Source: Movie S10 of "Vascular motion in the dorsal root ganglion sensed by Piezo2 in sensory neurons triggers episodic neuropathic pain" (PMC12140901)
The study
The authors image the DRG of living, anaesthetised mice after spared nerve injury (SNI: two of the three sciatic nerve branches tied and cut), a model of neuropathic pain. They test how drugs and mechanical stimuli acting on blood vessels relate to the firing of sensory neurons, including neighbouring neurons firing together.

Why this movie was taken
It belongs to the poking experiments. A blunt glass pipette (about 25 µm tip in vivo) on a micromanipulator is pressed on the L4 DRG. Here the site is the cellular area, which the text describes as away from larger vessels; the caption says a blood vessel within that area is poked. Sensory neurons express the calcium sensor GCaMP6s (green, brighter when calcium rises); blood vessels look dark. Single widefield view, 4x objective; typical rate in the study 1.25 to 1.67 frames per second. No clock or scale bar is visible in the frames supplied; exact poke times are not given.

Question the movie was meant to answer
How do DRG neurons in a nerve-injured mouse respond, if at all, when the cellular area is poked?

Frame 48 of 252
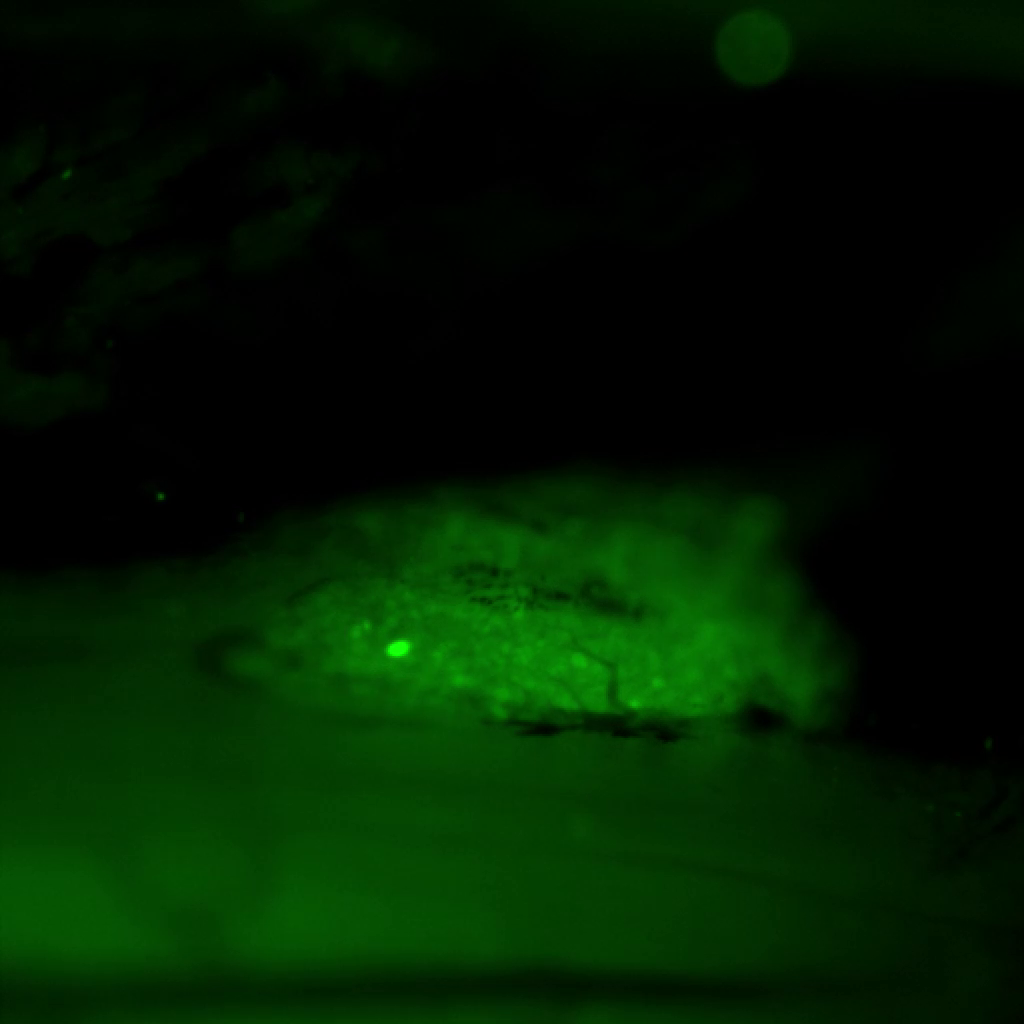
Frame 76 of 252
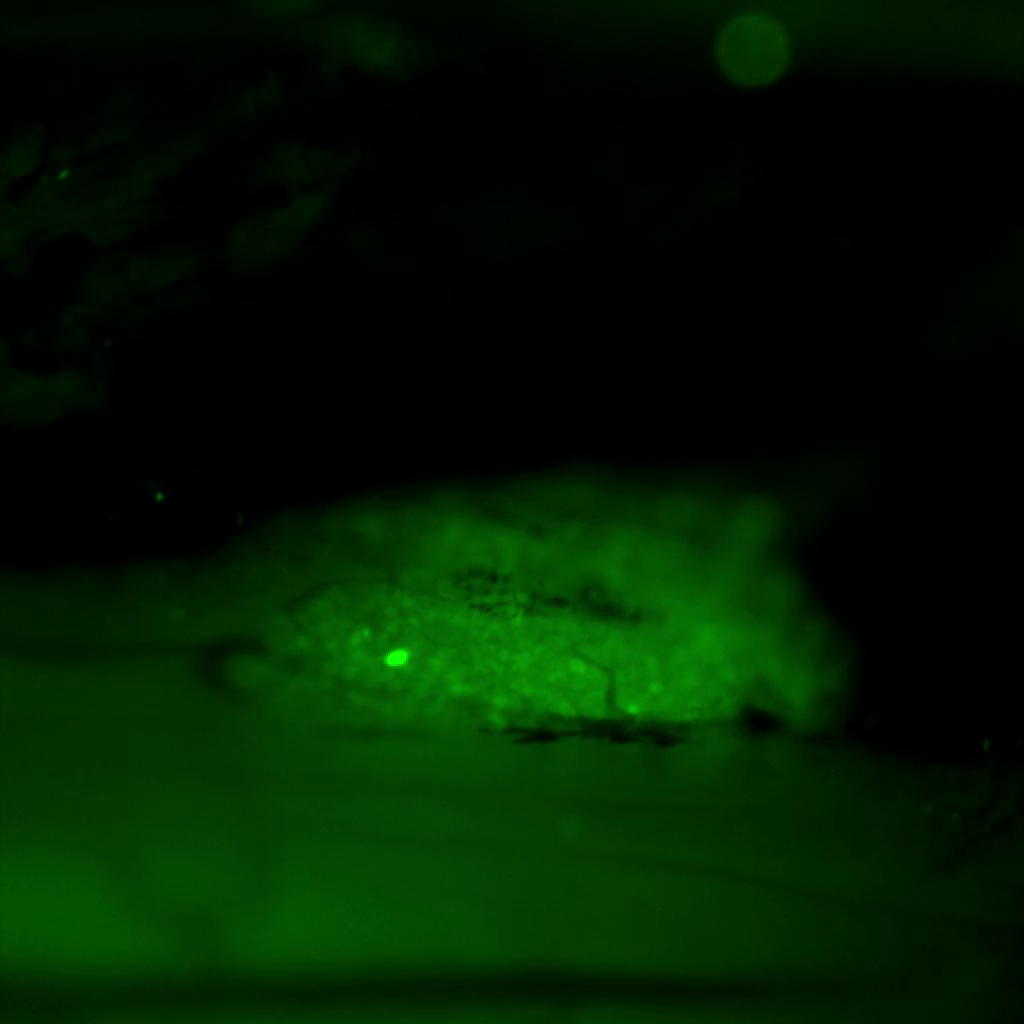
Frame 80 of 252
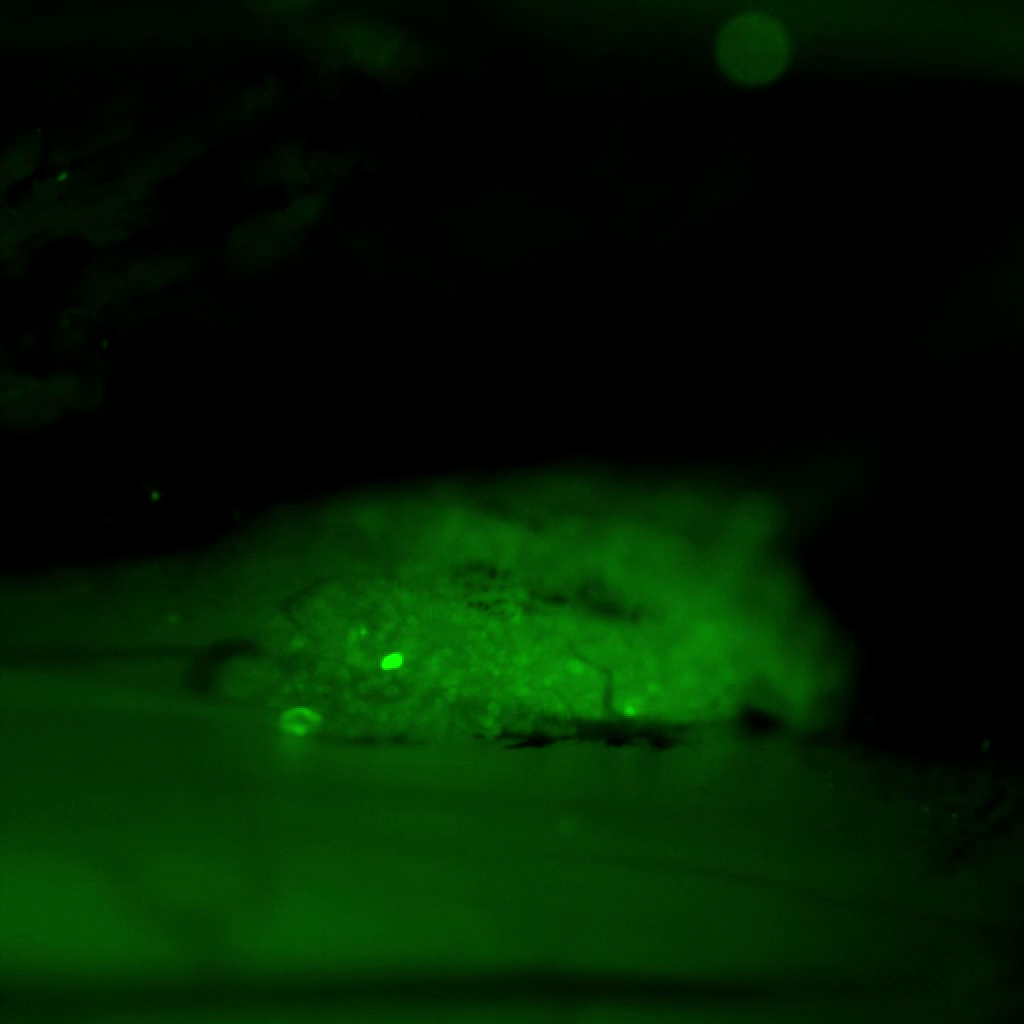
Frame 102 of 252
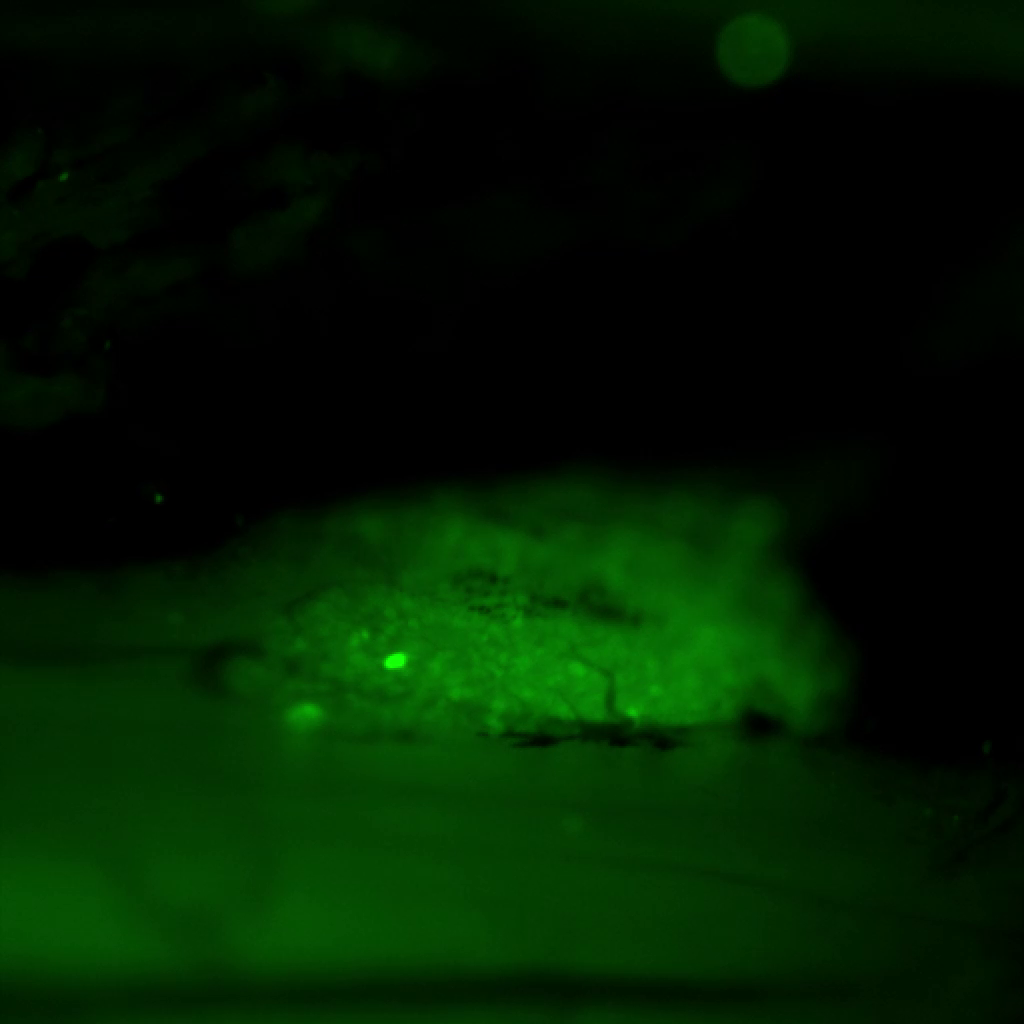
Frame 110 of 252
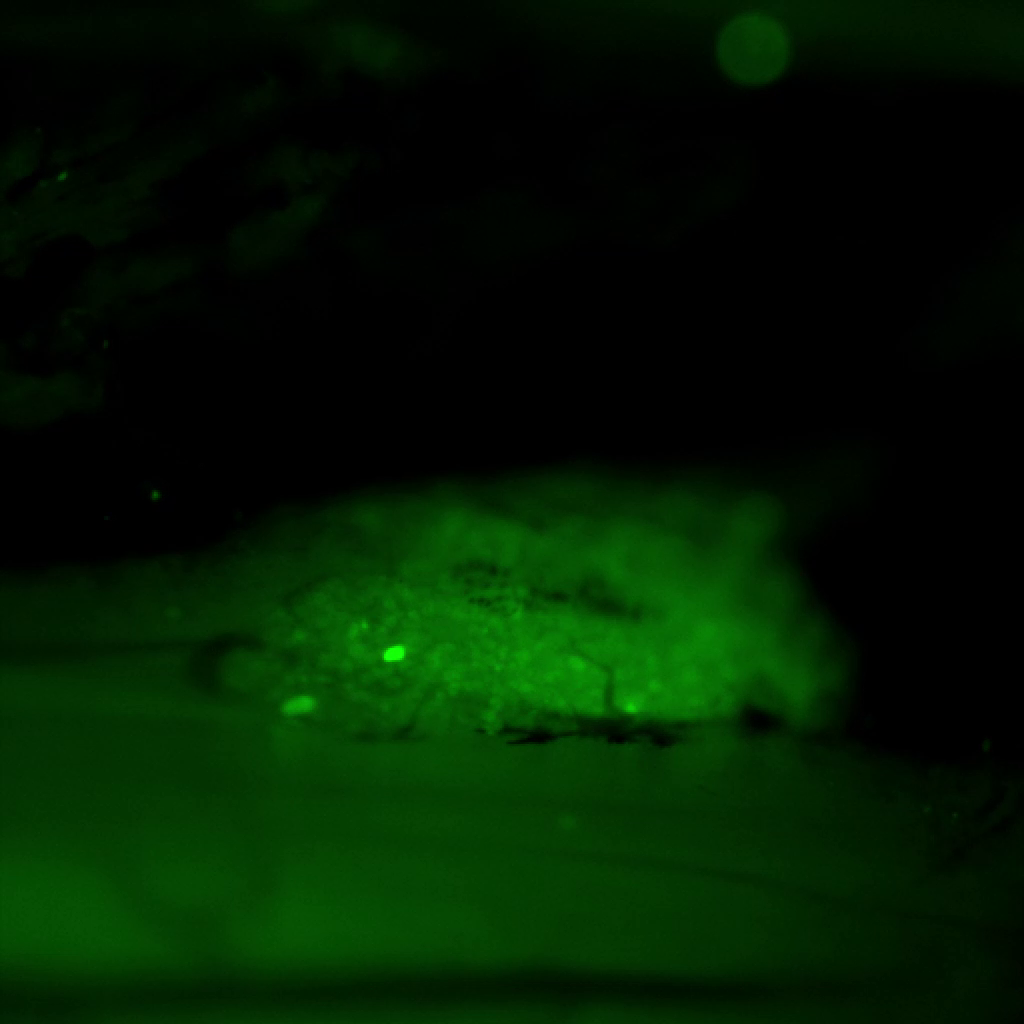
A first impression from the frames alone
The same small neuron may answer repeated presses at the narrow tip but not presses at the nerve-side edge. Seen: a soma brightens just after the first tip press (about frames 20 to 28), and one at nearly the same distance and direction from the persistently bright neuron brightens with the second tip contact (about 168 to 182) and again during a further pull (218 to 222). It is not noted to fire in the two edge presses (73 to 128). The notes treat these as separate events; the matching position suggests one cell. Inference: this may be a reproducible, site-selective, recovering response, unlike the locked-on edge cell, and so a better candidate for physiological mechanosensitivity. Weak points: focus shifts accompany the later events, and contact near frame 197 has no prompt response.

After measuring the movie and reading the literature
One neuron fires during several ganglion-tip pokes
In one nerve-injured mouse, one small sensory neuron lit up and recovered four times while a glass tip pressed the narrow end of its ganglion and not during edge presses, but it also failed once and the link to contact is not proven.

The strictest test came out against the claim. When tissue movements were found automatically, without my choosing contact times, the neuron followed only 4 of 15 movements, no more than chance (p=0.31). That test mixes pokes with releases and stage shifts, so it does not disprove contact driving, but contact driving is not shown.

What is seen is real calcium activity. Aligning each frame to the permanently bright neuron separates two small cells. The upper one, A, flashes about 17 times regardless of contact (p about 0.4). The lower one, B, is the reader's cell. It brightens at frames 21-27, 169-171, 176-178 and 218-221 by roughly 20-30 grey levels, against 3-6 around it, and recovers. A fluorescent ball gauges focus: the rises at 169 and 218 occur at constant focus, while the first and third overlap refocusing. B's five-pixel shift between first and last events matches the shift of surrounding texture, though the match is moderate (r=0.60), so a touching neighbour is possible.

With contacts timed by hand, B follows 4 of 5 tip steps (p=0.02-0.04) and 0 of 3 edge steps. The five tip steps are only three separate approaches, two of them answered, plus two further movements of a pipette already pressing. All contacts pooled are not significant. B ignores the approach at frame 200 and shows an event at 146-148 without clear contact, when three other cells also rise. The edge silence is not a detection failure: adding B's own transient to those frames is recovered readily, even at 60% size, if the soma stays in focus. Edge force is unknown.

My best reading, about 50%, is that tip deformation excites B reversibly; coincident spontaneous firing is close behind at about 40%. Whether soma, axon or a small vessel is responsible, and through which channel, is untested. The count is one cell, one movie, one mouse.

The source paper already reports that cellular-area pokes evoke only single-neuron firing, cites this movie, and gives 38.6% of pokes in injured and 33.6% in normal mice. Figure 5 shows no single-cell trace and Figure S5 shows an artery. What remains new is following one neuron across repeated pokes at two sites. The intact-nerve movie could not test it because of refocusing. The nearest other work opened probes cultured neurons. Decisive would be timed, force-matched repeat pokes at both sites with fixed focus and a no-contact period.

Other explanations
1. Spontaneous firing coinciding with contact, about 40%. For: A, P and Q fire without contact; B joins them weakly at 146-148; automatic test p=0.31. Against: B is otherwise quiet from about 30 to 168, including all edge presses.
2. Focus or motion artefact as the whole explanation, about 5%. It overlaps the first and 176-177 rises, and explains the plateau at 200-223 and the onset at 197. Against: ball constant at the 169 and 218 rises.
3. Two touching cells read as one, about 20% (can combine with the others). For: 5 px shift, texture match only r=0.38-0.60. Against: the local texture shifts equally.
4. Confusion with A: rejected by difference images, but it would mislead by eye since A is lit at 20, 182, 202 and 219.
5. Membrane damage: unlikely (about 5%), since B returns towards baseline each time.
6. Axonal rather than somatic activation: not excluded. The abstract of PMC4569744 says cultured DRG neurons responded to neurite but not soma deformation.

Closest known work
PMC12140901 (source, opened): nearest. Same movie; already reports single-neuron firing to cellular pokes. Left as new: following one identified neuron across pokes and two sites.
PMC4569744 (opened, excerpts): abstract says cultured DRG neurons responded to neurite but not soma deformation. Same direct probing; differs in culture and tool.
PMC11017743 (opened, excerpts): spontaneous activity in L4 DRG by in vivo GCaMP6s, with movement cautions; resembles cell A. No ganglion poking.
PMC6529466 (opened, excerpts): in vivo L4 calcium imaging after injury; stimuli at the paw.
PMC2922334 (search listing only): soma indentation of cultured mouse DRG neurons.
PMC4565551 (search listing only): chronic DRG compression, not acute poking.

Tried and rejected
Cell A as responder (17 onsets, not locked). Focus as the whole cause (ball gauge). Missed detection in the edge presses (injection test). A cluster at 146-148: four scattered cells, one coincidence, not pursued. S9 as a negative control: dominated by refocusing. Automatic motion test of contact locking: failed (p=0.31). A further literature search gave nothing closer.

